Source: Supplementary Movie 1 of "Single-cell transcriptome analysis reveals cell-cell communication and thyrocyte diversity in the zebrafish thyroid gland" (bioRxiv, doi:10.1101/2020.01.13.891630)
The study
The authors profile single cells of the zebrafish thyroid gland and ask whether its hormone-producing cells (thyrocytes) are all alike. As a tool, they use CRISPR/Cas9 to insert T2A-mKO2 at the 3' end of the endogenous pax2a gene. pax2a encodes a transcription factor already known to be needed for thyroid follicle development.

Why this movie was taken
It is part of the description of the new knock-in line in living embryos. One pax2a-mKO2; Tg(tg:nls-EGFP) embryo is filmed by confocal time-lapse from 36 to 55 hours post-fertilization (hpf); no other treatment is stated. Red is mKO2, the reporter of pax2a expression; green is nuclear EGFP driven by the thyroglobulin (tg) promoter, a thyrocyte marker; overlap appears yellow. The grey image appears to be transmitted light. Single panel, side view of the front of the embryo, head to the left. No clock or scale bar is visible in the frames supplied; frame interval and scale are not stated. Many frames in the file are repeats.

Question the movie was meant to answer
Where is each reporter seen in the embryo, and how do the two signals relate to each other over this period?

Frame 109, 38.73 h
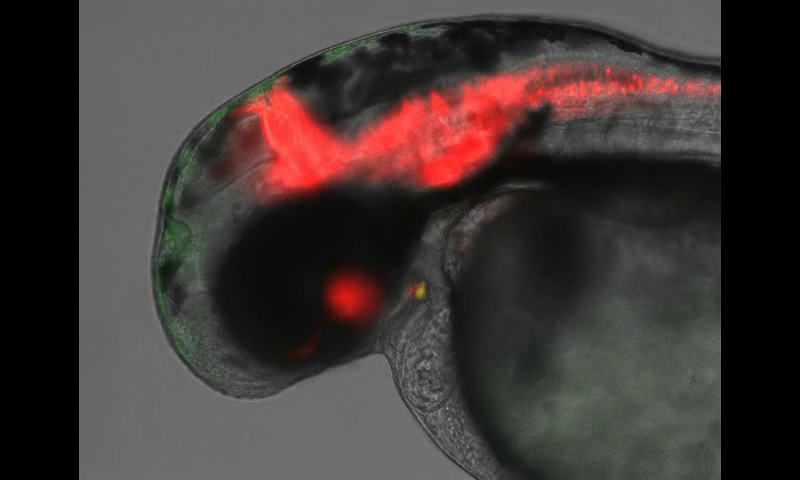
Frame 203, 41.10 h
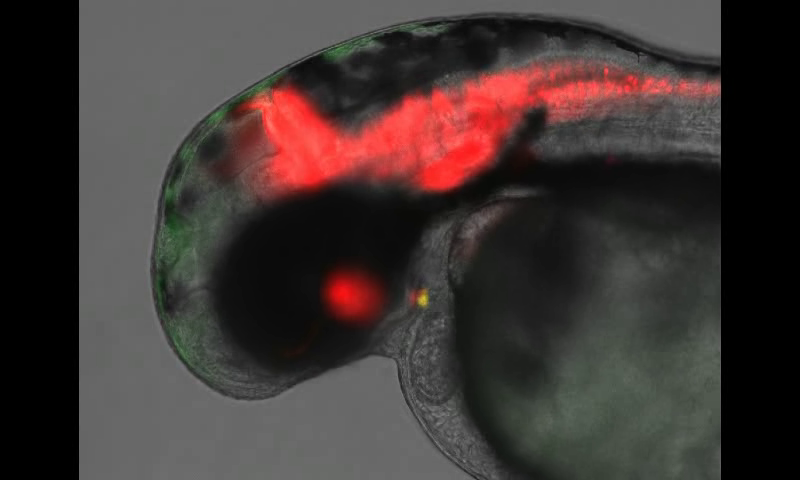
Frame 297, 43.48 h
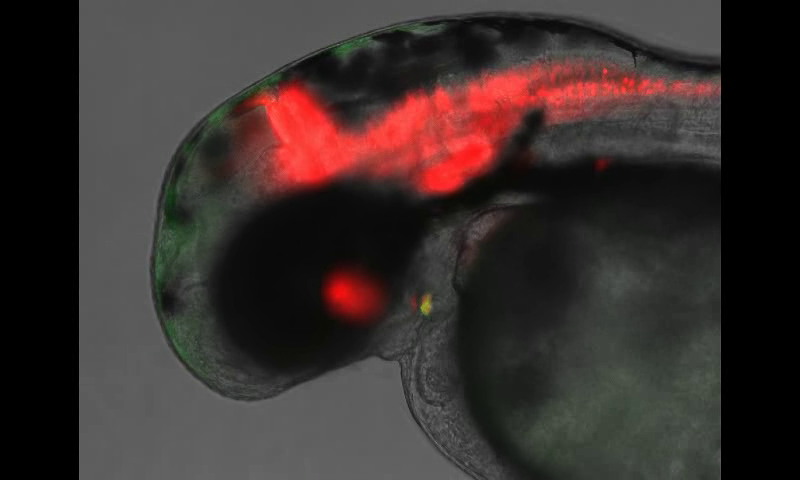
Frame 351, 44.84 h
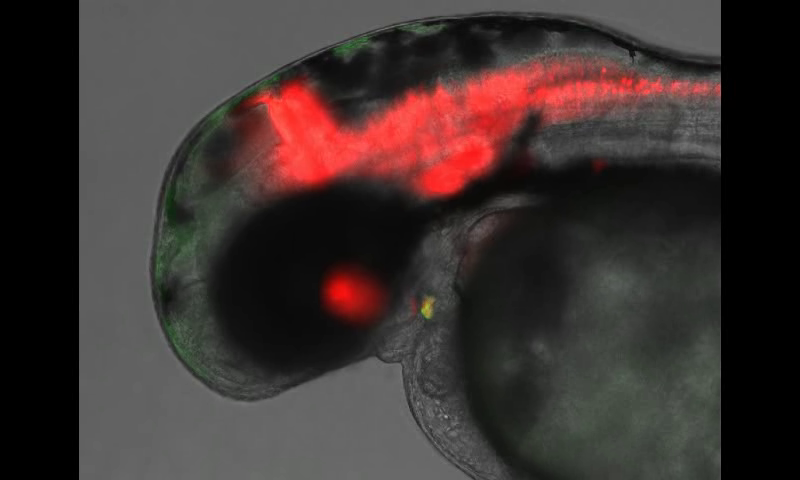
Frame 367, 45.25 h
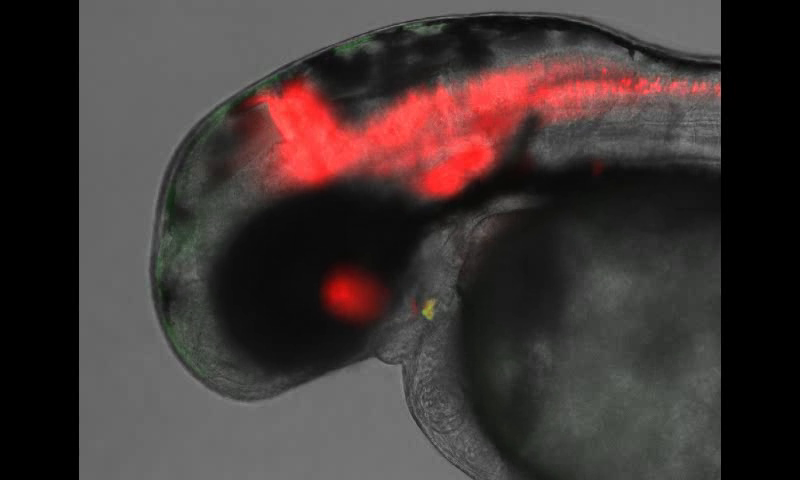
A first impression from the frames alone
An mKO2-positive, EGFP-poor neighbour separates from the thyroid group and fades without visibly activating the tg reporter. Frames: the patch is adjacent to the double-labelled core from about 38 h. It stays low in EGFP, becomes a sliver, and moves ventrally and slightly headward with the jaw while the core moves toward the heart. It is only a trace by 55 h. Inference: cytoplasm of the same thyrocytes would move with their nuclei, so this is probably a separate cell or group. It could be pax2a-positive endoderm that does not take the thyroid fate, or jaw or mouth-floor tissue that only starts next to the gland. If it is endodermal, it would be a visible case of pax2a-positive cells leaving the thyroid field. Loss of focus could explain the fading but not easily the opposite movement.

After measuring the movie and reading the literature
Red-only patch parts from the forming thyroid
In one filmed zebrafish embryo, a small patch beside the forming thyroid carries the pax2a reporter but shows no thyroid-hormone-gene reporter, moves apart from the gland and slowly fades; it may be surplus non-thyroid cells, but which tissue it is and why it moves were not tested.

This is one patch in one embryo, with no depth, no lineage label and no second movie. Identity and cause of movement are untested.

What is seen. From 38.3 h (frame 91) a small mKO2 patch sits against the eye-facing side of the double-labelled thyroid. It is above local red background in 109 of 109 sampled images, though only a trace after 54 h. Once clear of the core's glow, it shows no EGFP in 79 of 79 images (from 43 h), while the core is strongly green; at the core's colour ratio it would show about 32 units. Before 43 h the green level cannot be read cleanly. Patch and core part steadily, from 8 px at 40 h to 33 px at 55 h. The patch becomes an oblique streak at the base of the lower-jaw bulge. Its peak falls about three-fold between 45 and 55 h, while core red and green stay nearly level. Bleaching, eye shadow and the refocus at frame 367 do not explain this; a change of depth could contribute.

The reader's inference that this is not cytoplasm of the same thyrocytes is well supported. "Leaving the thyroid field" is not shown. I tested whether tissue growth carries the two apart by tracking grey texture. Forward tracks at the patch resemble its headward shift but fall short of its ventral shift; backward tracks agree less, with errors of 6-8 px. Tracks at the core did not reproduce its tailward shift in any of 8 runs. Passive divergence is plausible, but real movement of gland or patch through tissue remains possible.

The best identity, inferred, is non-thyroid pharyngeal-floor endoderm (about 50%). Fixed-embryo work finds more Pax2a-positive foregut cells than thyroid cells, a decline from 28 to 55 hpf, and surplus cells staying in the epithelium with falling Pax2a (PMC10214844). Timing, contact, lack of tg reporter and fading fit. Oral ectoderm, pouch or jaw tissue lying alongside in projection is a serious rival (about 33%).

The source paper does not mention the patch. Its 55 hpf panels show only the gland, which neither supports nor rules out a fading patch; its adult cytometry is gated on GFP-positive cells; the graphical abstract is unrelated.

What is left as new is modest: a live view, in one embryo, of what may be a population already counted in fixed ones. A z-stack with sox17 lineage, E-cadherin and nkx2.4b labels, plus photoconversion at 40 h, would decide.

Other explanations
1. Another pax2a-expressing tissue lying beside the gland in projection (oral ectoderm, first pouch epithelium, jaw or arch tissue), about 33%. For: ends within the base of the jaw bulge, streak-like, probably a depth-collapsed side view. Against: initial contact with the gland, a fade on the published endodermal schedule, no such domain mentioned for this line or for an independent pax2a knock-in described at 24 hpf. Untested.
2. Cytoplasm or a detached fragment of thyrocytes, about 5%. Against: a four-fold rise in separation with no green nucleus in 79 of 79 images.
3. Late thyrocytes that would switch tg on after the movie, about 7%. Against: no EGFP from 43 to 55 h and growing distance; cannot be followed beyond 55 h.
4. Autofluorescence, blood or bleed-through, about 5%. For: diffuse red also lies along the yolk edge; no non-transgenic sibling was imaged. Against: one persistent discrete shape, red only, in 109 sampled images.
5. Fading by focus, depth or thinning rather than loss of reporter: about 40% for the fade alone. The core does not fade, but depth was not measured, and the fall is fast for a stable fluorescent protein after gene shut-off alone (inference).
6. Melanin removing green more than red: rejected for late frames, where local grey is not reduced.

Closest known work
PMC10214844 (opened; nearest): same - Pax2a+ endodermal cells outnumber thyroid precursors, only a subset gains Nkx2.4b, Pax2a+ number falls over 28-55 hpf, non-thyroid cells are favoured to stay in the pharyngeal epithelium and lower Pax2a; apoptosis not excluded. Differs - fixed embryos and counts, Nkx2.4b rather than tg. Left as new: a live, single-embryo record of a pax2a-reporter-positive, tg-reporter-negative patch next to the gland, its separation and fade.
PMC8213386 (opened by keyword): review; two-step specification, budding and detachment from the pharyngeal floor. No live tg-negative patch in the passages read.
PMC5492657 (opened by keyword): independent pax2a knock-in at 24 hpf; no thyroid or pharynx passage found.
PMC5884836 (opened by keyword): pax2a crispants lose thyroid; does not treat such cells in the passages read.
PMC10700497 (not opened, abstract): thyrocytes protrude from the primordium and make new follicles; differs because those are thyrocytes.
The journal version of the source paper and Opitz 2012 were not found among search results and not read.

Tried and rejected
Bleaching or display rescaling (core and otic red do not fall; MHB is near saturation and weak as a control). Eye-pigment shadow in late frames. Splice effect at frame 367: sharpness changes, but colour and distance trend continue. Withdrawn: my earlier claim that most of the divergence matches surrounding tissue movement. Repeating with four window sizes, forward and backward, gave 6-8 px closure error at the patch and failed to reproduce the core's tailward shift in 8 of 8 runs. Whole-crop red thresholding merged patch and core before about frame 361, so profiles and a nearest-centre split were used; early integrated values still carry core bleed.

